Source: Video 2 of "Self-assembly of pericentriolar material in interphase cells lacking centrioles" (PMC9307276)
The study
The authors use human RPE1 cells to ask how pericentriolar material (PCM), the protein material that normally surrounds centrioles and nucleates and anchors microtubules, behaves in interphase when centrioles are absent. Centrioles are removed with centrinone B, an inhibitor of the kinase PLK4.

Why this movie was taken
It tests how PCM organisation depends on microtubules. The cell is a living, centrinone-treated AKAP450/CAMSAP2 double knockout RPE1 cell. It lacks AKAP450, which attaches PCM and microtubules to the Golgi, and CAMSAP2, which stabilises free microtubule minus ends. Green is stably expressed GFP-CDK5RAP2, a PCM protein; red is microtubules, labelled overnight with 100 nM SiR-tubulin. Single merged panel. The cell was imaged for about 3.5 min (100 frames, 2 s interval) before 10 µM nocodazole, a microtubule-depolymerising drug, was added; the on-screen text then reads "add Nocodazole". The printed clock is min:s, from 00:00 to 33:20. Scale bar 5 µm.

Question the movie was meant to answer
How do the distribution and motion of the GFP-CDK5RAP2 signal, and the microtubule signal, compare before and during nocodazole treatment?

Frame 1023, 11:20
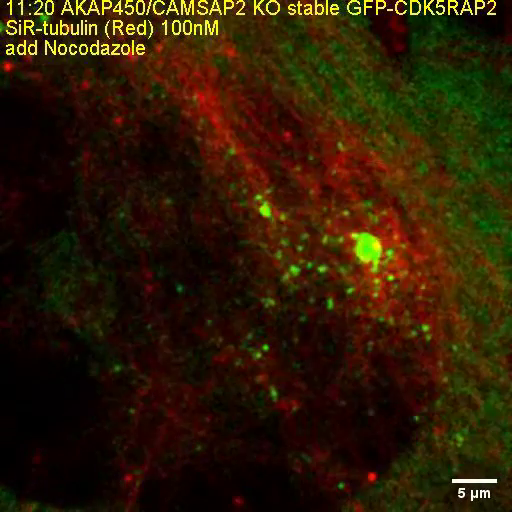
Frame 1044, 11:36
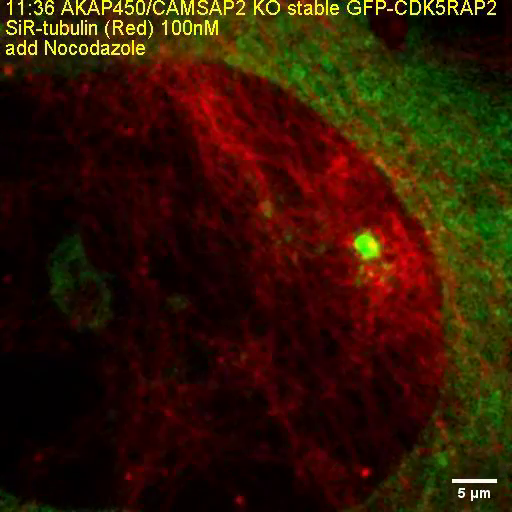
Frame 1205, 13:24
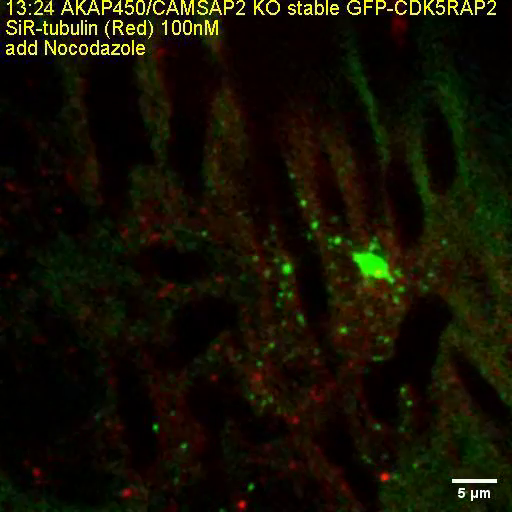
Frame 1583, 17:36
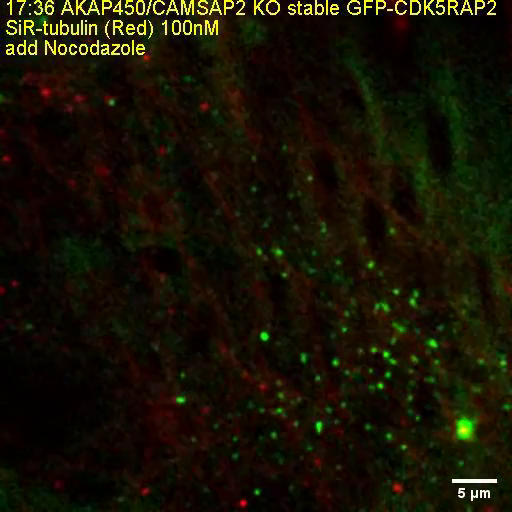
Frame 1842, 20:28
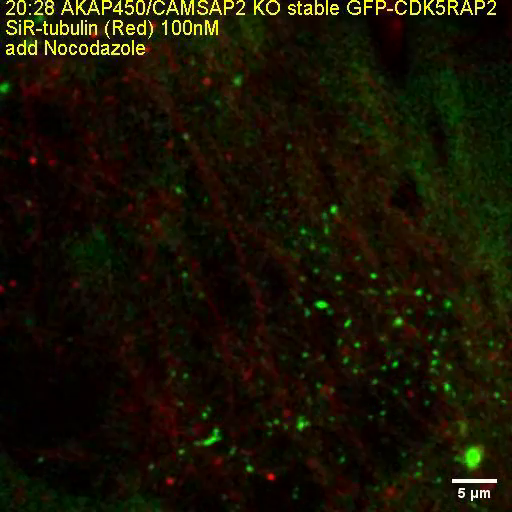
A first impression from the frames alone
A multi-micrometre PCM body runs alone through a depleted microtubule network. Between 13:24 and 17:36 the largest PCM body travels about 21 µm, with its fastest phase at about 14:04-14:48, while the surrounding small particles show no matching drift. Passive diffusion should move the largest body least, so a force must act selectively on it. A tubulin-positive spot mostly leads, which fits dynein on a few residual microtubules (inference). The study's AKAP450-knockout cell that keeps CAMSAP2 reportedly moved little late in nocodazole, so loss of CAMSAP2 might permit this mobility. That comparison rests on very few cells.

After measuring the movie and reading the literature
Main PCM cluster travels as microtubules vanish
In one cell whose microtubules were being dissolved by a drug, the largest remaining clump of centrosome material travelled about 21 micrometres in four minutes while the specks around it mostly stayed put; what moved it was not tested, and no microtubule track could be seen ahead of its fastest stretch.

The tests that would establish cause cannot be run on this movie: dynein or myosin inhibition, microtubule polarity, and a second cell. The one accessible test, for a tubulin track ahead of the fast stretch, came out against: red signal on the future path is 8.0, within the 5.2-19.3 of parallel lines, because the path crosses a dark gap.

What is seen is one excursion in one cell. As nocodazole dissolves microtubules, the compact PCM cluster sheds particles and its remaining core then leaves. From 13:24 to 17:36 it moves a net 20.7 µm along a 33 µm path, including 7.7 µm in 24 s. It first moves about 3.6 µm the opposite way, then reverses, runs and creeps, leaving fragments behind.

The surroundings mostly do not follow. None of 22 tracked particles reaches half the core's speed. A linking-free test finds 2-5% of particles at the core's step against 1-2% in controls, while 30% artificial co-movers are easily detected. That small excess, and only two tracks within 5 µm, leave room for very local flow. The same cell supplies a contrast: its later return of about 25 µm is larger and partly shared by neighbours. Thus bulk displacement does occur in this cell, but does not describe the outward run.

The tubulin-positive spot leads in 41 of 48 moving frames, yet trails in all 6 recounted frames at 1291-1339, within the fast phase, with strands behind the core. Channel misregistration is negligible. Microtubules dragged behind a pulled core would look like this, but pushing would too.

Motor transport along or with residual microtubules remains the best reading, at about 0.55, mostly because the source paper shows dynein-dependent PCM dispersal in this genotype that stops when microtubules are gone. Local actomyosin or cytoplasmic displacement is the main rival, at about 0.3.

The CAMSAP2 idea has no support. The single-knockout movie has no core; its particles stop too, as do the double-knockout particles late. Its zero counts are weak because of coarse sampling. Videos 3 and 7 lack PCM clusters, so repetition is not testable.

The paper describes small clusters running. Figure 4E appears to show this cell with the large body outside the enlarged box, without comment; Figure 1-figure supplement 3B shows its stable cluster before drug; a supplement shows long runs of 2 µm bodies in a second cell. Figures 5 and 6 add no core run. What is left as new is modest: in one cell the residual core itself relocates, mostly without its neighbours.

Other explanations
1. Local cytoplasmic or actomyosin displacement, about 0.3. For: the core enters and partly fills a dark gap, with no tubulin track seen there; this cell later shows partly shared bulk displacement of 25 µm; neighbours within 5 µm are too few (2 tracks) to exclude very local flow. Against: particles beyond 5 µm do not move with it.
2. Pushing or release by microtubules still attached to the core, about 0.08. For: red trails in the fast phase. Against: red leads at other times (41 of 48 overall).
3. Stage drift, refocus or splice, <0.03: the focus jump (11:28-11:36) precedes the window; satellites and texture stay put.
4. Identity switch, <0.02: the core is followed continuously at 4 s.
5. Diffusion, <0.02: reversal then directed run of a body several µm across.
Separate claim, CAMSAP2 loss permits it: untested, no support. Single-KO particles also stop (0 runs in 179 track-min late), as do double-KO particles; the contrast mixes depolymerisation stages, and the single KO has no core. One cell per genotype.
SiR-tubulin stabilisation may preserve tracks; untestable here.

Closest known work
PMC9307276 (source, opened) is nearest: same movie and same kind of event, dynein-dependent PCM cluster runs during partial depolymerisation. Left as new: measuring that the residual main body itself relocates 20.7 µm without its neighbours, in one cell.
PMC7348834 (review, passages read): dynein and actomyosin both position centrosomes and local nocodazole shifts them; differs in having centrioles and local drug. It keeps the myosin rival open.
PMC7759381 (abstract only): asters co-move with cytoplasm; here neighbours mostly do not.
PMC13232285 (abstract only): pericentrin engages dynein.

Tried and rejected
Loose nearest-neighbour linking picks up noise and biases drift to zero; replaced. The 6 px gate cannot follow fast movers; supplemented by a gate-free pair test with injection control. Satellite-cloud median shifts about 4 x 5 µm toward the core, but spot number nearly doubles as focus changes; it is ambiguous and not counted either way. Time-shuffled run control breaks tracks and exceeds the real run rate in dense early windows (0.64 against 0.05 before drug; 1.55 against 0.33 early), so early run rates are not used as evidence. Within the claimed window only 8 small-particle runs were found; the shuffle gives 0.07 per track-min against 0.07 at 14:52-17:36, so these runs are not evidence of track-based motion. Video 5 at 6.7 s sampling misses fast runs and finds none even in washout, when clusters are reported to move, so its zeros are weak. Block matching missed the return. The visible-track test went against a track for the fast stretch and is contaminated later.

